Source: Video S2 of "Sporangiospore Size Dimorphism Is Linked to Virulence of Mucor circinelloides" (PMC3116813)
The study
The authors compare asexual spores (sporangiospores) of different sizes from the fungus Mucor circinelloides, a cause of mucormycosis, looking at their growth, their encounter with macrophages and their virulence in animal hosts.

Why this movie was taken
It is one of a pair following spores placed on rich medium (YPD) in a 6-well plate, without host cells. This one shows the small spores, from the (+) mating type strain NRRL3631 of M. circinelloides f. lusitanicus (about 4.7 µm long on average when collected); the companion movie shows large spores of the (−) strain R7B. It is a single greyscale transmitted-light view, with no fluorescent marker described. The methods give one image every 30 s, but it is unclear whether every image was kept in the movie, and many frames are repeated. The frames shown have no clock or scale bar; total duration is not stated for the file.

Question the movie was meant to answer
How do the size and shape of these small spores change over time on growth medium, and when do any changes occur?

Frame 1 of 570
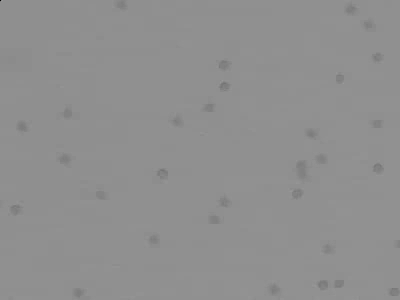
The scattered cells are sporangiospores of Mucor, single-celled asexual propagules that carry the fungus to new food, or into a host. Each packs cytoplasm, and often more than one nucleus, with stored reserves inside a tough wall. In Mucor and related fungi, glucose and other nutrients wake such a spore: it breaks down reserves such as trehalose, takes up water and makes new wall over its whole surface, so it swells as a sphere. Growth then becomes polarized, as secretory vesicles carry wall material to one or a few sites, and a germ tube emerges and extends into a largely undivided, multinucleate hypha. With little oxygen and high CO2, Mucor can instead bud like a yeast.

YPD supplies sugar and amino nitrogen with no macrophages present, so the movie tests the spores' own timetable: whether a small spore, probably starting with fewer reserves, must grow for long before it can germinate.

At this point the spores look ungerminated. About thirty compact, roughly round cells lie mostly apart, with one touching or overlapping pair and no germ tubes, buds or hyphae. They are similarly small, but defocus and compression hide their walls and contents, so slight early swelling could not be excluded.

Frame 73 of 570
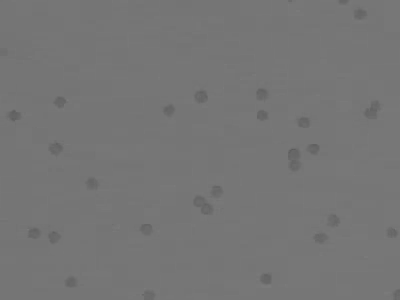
The spores have probably begun to swell, though none has visibly germinated: they remain round, with no tube or bud emerging. Spores that can be followed widen by roughly a tenth to a fifth. The initially sharp ones do so as well as the blurred ones, and early blur would have made cells look no narrower than they are, so better focus alone is an unlikely cause. The gain is still close to the limit of this coarse image. The likely process is that spores have sensed the glucose and are mobilizing reserves, hydrating and loosening their walls, none of which this view can report.

The spores have moved as two coherent groups, sliding past each other in nearly opposite directions while keeping their spacing within each group. Such shared travel fits passive transport, probably cells at different depths carried by medium flow and stage drift, as these spores lack flagella. The new pair and central trio therefore come from separate spores meeting in projection, not from budding or division. The original doublet now resolves into two round cells side by side, and its origin remains unclear.

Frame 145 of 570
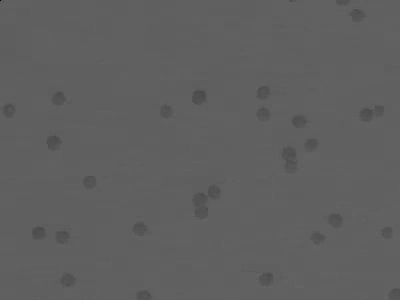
The spores are swelling as spheres, while every cell that can be followed stays round with no germ tube or bud. Individual spores widen by nearly another fifth over this stretch, to about 1.3 to 1.4 times their starting width, which would mean more than twice the volume if they remain spherical. The field dims steadily, but the spores' contrast against it changes little, and lone cells that stay in place show the same gain, so a change in edge contrast is an unlikely explanation. Water uptake with loosening and renewal of the wall all round would enlarge a spore this evenly. Overlapping neighbours, such as the pair near the field's edge, also move apart, but loose cells settling side by side would do the same.

The sliding of the two groups has largely ended, leaving short displacements in differing directions. The spores have probably settled onto the well bottom, where weak flow and Brownian jostling still nudge them. No new cells have appeared, so the population is not dividing. The metabolic awakening that would drive swelling, such as trehalose breakdown, remains inferred.

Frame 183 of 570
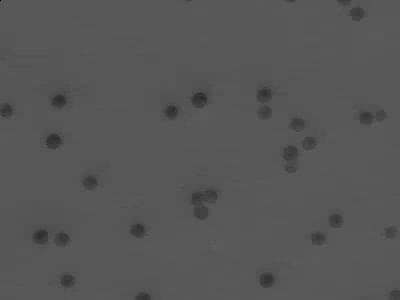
The spores are still ungerminated spheres, and no tube, bud or additional cell appears. They widen only slightly over this shorter stretch, by perhaps a twentieth, so spherical growth is continuing slowly if at all. Nutrient sensing, reserve breakdown and wall loosening would add little to form over this time.

Many cells gradually gain darker centres and hazy rims in the second half of the interval. This is probably a focus shift: it affects many spores together, while others, including the lower members of the clusters, change less, as expected if cells sit at different heights. A change in cytoplasmic density cannot be excluded, but this contrast alone cannot show it.

Neighbours move in mixed ways. The doublet's centres separate further, as swelling cells in contact would, but the vertically aligned pair draws closer across a gap, and the outer cell of the trio swings in against its neighbour. Spacing between loose spores therefore reports jostling and settling as well as growth, and the widths of single spores are the safer guide to swelling here.

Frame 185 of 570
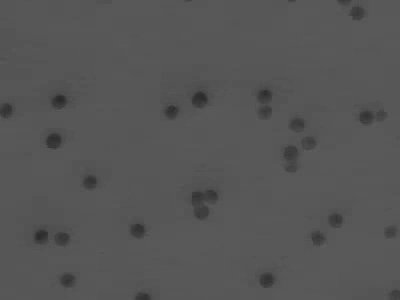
The spores remain ungerminated spheres, with no tube, bud or new cell, and they keep their widths over this very short interval. Almost all keep their places too. The exception is the vertically aligned pair, whose cells lie slightly nearer each other, continuing the slow approach already under way. They still show no sign of having grown into contact, so this is whole cells drifting together and not swelling.

This stillness says nothing against continued growth. At most a few images, perhaps a minute of real time, separate these views, and isotropic growth in Mucor-type spores generally takes hours (4 to 6 h in Rhizopus delemar [PMC6158513]), so wall synthesis and water uptake could be under way without a measurable gain in diameter. The stillness does suggest that the spores are now resting on the well bottom, with little flow to move them.

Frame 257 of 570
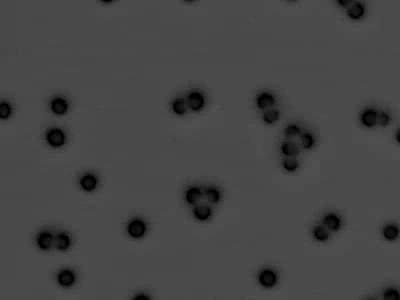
The spores are gathering into small clumps while they go on swelling, still ungerminated. Several neighbours close a clear gap: two separate pairs near the lower edge and then one near the middle come together, and the loose spores beside the right-hand doublet join it as a cluster of four. Most contacts form early, and partners then largely hold their places. Partners converge along different directions, so a shared flow cannot explain it. Short-range attraction or settling into common low spots could bring them together. In other fungi, wall remodelling during swelling makes spores sticky, so adhesion may hold them, though it cannot close a wide gap.

The darker, ring-like rims and clear centres are partly a focus change, which inflates apparent diameters. Yet the trio's centres move apart by roughly a tenth after the rims have formed, while its cells stay in contact, and the steepest edge of lone spores moves outward too. Isotropic growth has therefore continued, bringing the spores to about 1.6 or 1.7 times their starting diameter, or four to five times the volume if spherical. No germ tube or bud is visible.

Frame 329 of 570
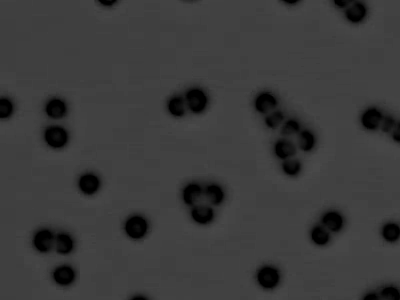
The spores continue swelling as spheres, and the growth is now plain. Lone spores broaden gradually by roughly a fifth to a quarter, while the centres of the trio and of several touching pairs move apart by about 10 to 15% with the cells still in contact. Defocus and dimming probably thicken the outlines and account for part of that difference, but they would not push touching centres apart, so real enlargement is well supported. The spores are now nearly twice their starting diameter, or about six to eight times the volume if spherical.

They are probably taking up water and nutrients, with turgor stretching walls that new chitin and chitosan reinforce all round. No tube or bud appears, so polarity is not yet visible. Some pale cells within chains enlarge little, perhaps because they are waking later, though neighbours' optical overlap obscures them.

Aggregation also continues: a pair joins the group of four, making a chain of six, and the separate vertical pair at the opposite side of the field narrows its gap. Growing diameters help close gaps, but inward movement of whole cells contributes too.

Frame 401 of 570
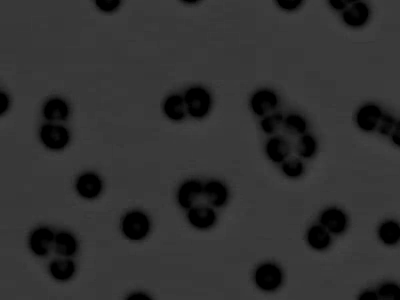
The spores keep growing isotropically and still show no polarity. Lone spores widen steadily by another fifth or so, and centres in several touching pairs move apart by about 10 to 16%, so dimming and defocus alone cannot explain it. Diameters are now more than twice those at the start, suggesting roughly tenfold the volume if the spores are spherical. That much enlargement probably needs new cytoplasm and wall as well as water. No tube or bud is visible, so wall delivery still appears to be spread over the whole surface.

Clumping continues in quick steps: a loose spore jumps onto the lower-left pair early on, then the vertical pair closes its gap. Both contacts persist, consistent with sticky walls. The chain of six later opens into a loose ring with a tail, probably because swelling cells push on attached neighbours. One of its pale cells darkens and broadens as it shifts outward, which weakens my suggestion of late waking and favours optical overlap.

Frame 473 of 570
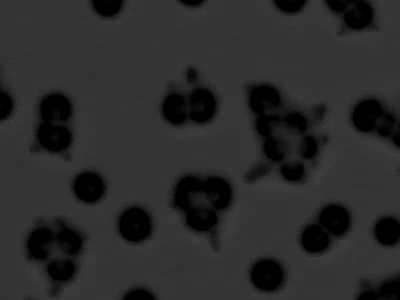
The spores have begun to germinate: several have switched from growth all round to polarized growth. The first germ tube emerges from the ring-shaped cluster about midway through this interval and lengthens steadily to roughly a swollen spore's diameter. Tubes or short bumps then appear on the doublet, the trio, the vertical pair and the lower-left clump. The longest are elongated with no bud-like neck, which favours hyphae over yeast budding. Vesicles are probably now carrying wall material to focused tips.

Lone spores, and one touching pair, show no tube but keep swelling by about another fifth, to roughly 2.5 to 3 times their starting diameter, or some 15 to 25 times the volume if spherical. Rhizopus delemar spores similarly swell from about 5 to 13 µm before tubes emerge [PMC6158513]. Contact may hasten germination, through shared CO2, lower oxygen or other signals; alternatively, early-waking spores may be stickier. The sample is small, and tubes growing toward or away from the viewer would be hidden.

Visible tubes mostly point outward from their clumps. In Rhizopus, germ tubes also avoid neighbours, possibly through local oxygen gradients, though tubes directed inward could be masked here.

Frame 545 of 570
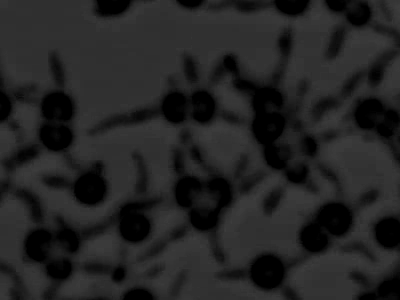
Germination has spread through most of the population, and growth now goes mainly into tubes. Spore bodies hardly widen and the doublet's centres keep their spacing, while its leftward tube emerges early and reaches over two spore diameters. These long, mostly smooth tubes strengthen the hyphal reading over budding. Turgor probably extends each tip as vesicles deliver new membrane and wall there. Many spores send out two or more tubes, multiplying the sites for reaching nutrients.

The formerly tubeless touching pair germinates, then most lone spores follow; one near the edge still shows none. Isolation therefore does not prevent germination but accompanies a delay, while the pair's lateness shows that contact alone does not set the timing.

My suggestion of outward avoidance weakens: a lower-left clump tube reaches a lone spore, and trio tubes approach the doublet, though paths may cross at different heights. Bends and apparently detached segments fit tubes leaving focus. The large cluster also rearranges, perhaps pushed by tubes.

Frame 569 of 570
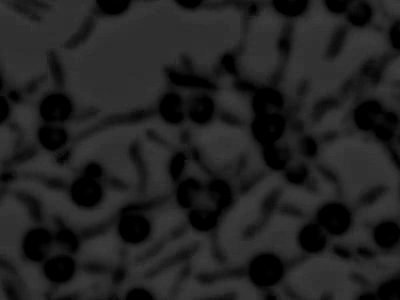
The germinated spores are now elongating as young hyphae, with growth concentrated at the tips while the round bodies hold their width. The doublet's long tube advances steadily until its tip reaches the lower cell of the vertical pair, though it may pass at another height. A spore at the upper edge sends out a tube that soon exceeds a body's diameter, and lone spores extend theirs too.

Extra polarity sites also keep forming: the left lone spore and the vertical pair each add a tube late in the interval. Vesicle supply is probably now divided among several tips per cell. The knob on that lone spore darkens but stays round, as a bud would, yet a tube seen end-on is likelier given its neighbours. The dark bar above the doublet probably reflects tubes growing at another height.

One spore near the right edge still shows no tube. Overall, these small spores show a long phase of gradual spherical growth, to roughly 2.5 to 3 times their starting diameter, before germination that is staggered between cells.

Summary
These Mucor sporangiospores germinate in two growth modes: expansion over the whole surface, then extension at focused tips. Expansion starts early and is gradual: single spores widen by a tenth to a fifth by frame 73 and to about 1.4 times their starting width by frame 185, while staying round. Loose spores gather into clumps by frame 257, as swelling continues. By frame 473 spores reach roughly 2.5 to 3 times their starting diameter, or some 15 to 25 times the volume if spherical. That probably requires water uptake plus new cytoplasm and wall.

The first germ tube appears about midway between frames 401 and 473. Most spores have tubes by frame 545, while bodies hardly widen, so secretion has probably been redirected to tips. By frame 569 young hyphae cross much of the field, and many spores have two or more tubes. Frames cannot be converted reliably to minutes because images repeat and some may be missing.

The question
The movie answers it partly: the sequence and relative sizes are clear, but absolute sizes and times are not. Small spores grow as spheres from early on (frames 1–473), with no long phase of constant size, then become spheres bearing tubes (frames 437–569). Tubes start near frame 437, after most of the swelling. The late growth is best shown by spacing: centres of the touching pair near the lower right move apart about 1.65-fold between frames 257 and 473. The early growth rests on the widths of single spores, only about ten pixels across at first, so its exact onset is uncertain. Focus change from about frame 175 inflates later outlines, hence the range for total growth. In the companion movie of larger spores, a spore with a short tube is in view by frame 45 of 499 and resident ones put out tubes by about frame 100. That fits less swelling before germination, but unmatched start times and frame intervals prevent a direct timing comparison.

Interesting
1. Spores clump while they are swelling, mostly between frames 185 and 257, and contacts mostly persist. Wall remodelling may make them sticky, or they may simply settle together. Confidence is high for clumping, low for adhesion. Gentle flow, wall-component staining and killed spores would test this.

2. Several clumped spores germinate before lone ones, but one touching pair is also late. Local CO2, oxygen or secreted signals might hasten germination; early wakers might instead clump more. Confidence is moderate for the timing and low for the cause. Time-lapse of many spores at set spacings, with controlled gases or medium flow, could separate these.

3. Bodies nearly stop widening once tubes extend, and many spores form several tubes. The lone spore near the lower edge sends out one to the left and another to the lower right, while the tube on its upper right side grew to it from the neighbouring pair. Wall delivery may shift from the whole surface to several competing tips. Confidence is fairly high for the growth switch, low for the mechanism. Labelled vesicles or chitin synthase, with nuclear counts and three-dimensional imaging, could test it.

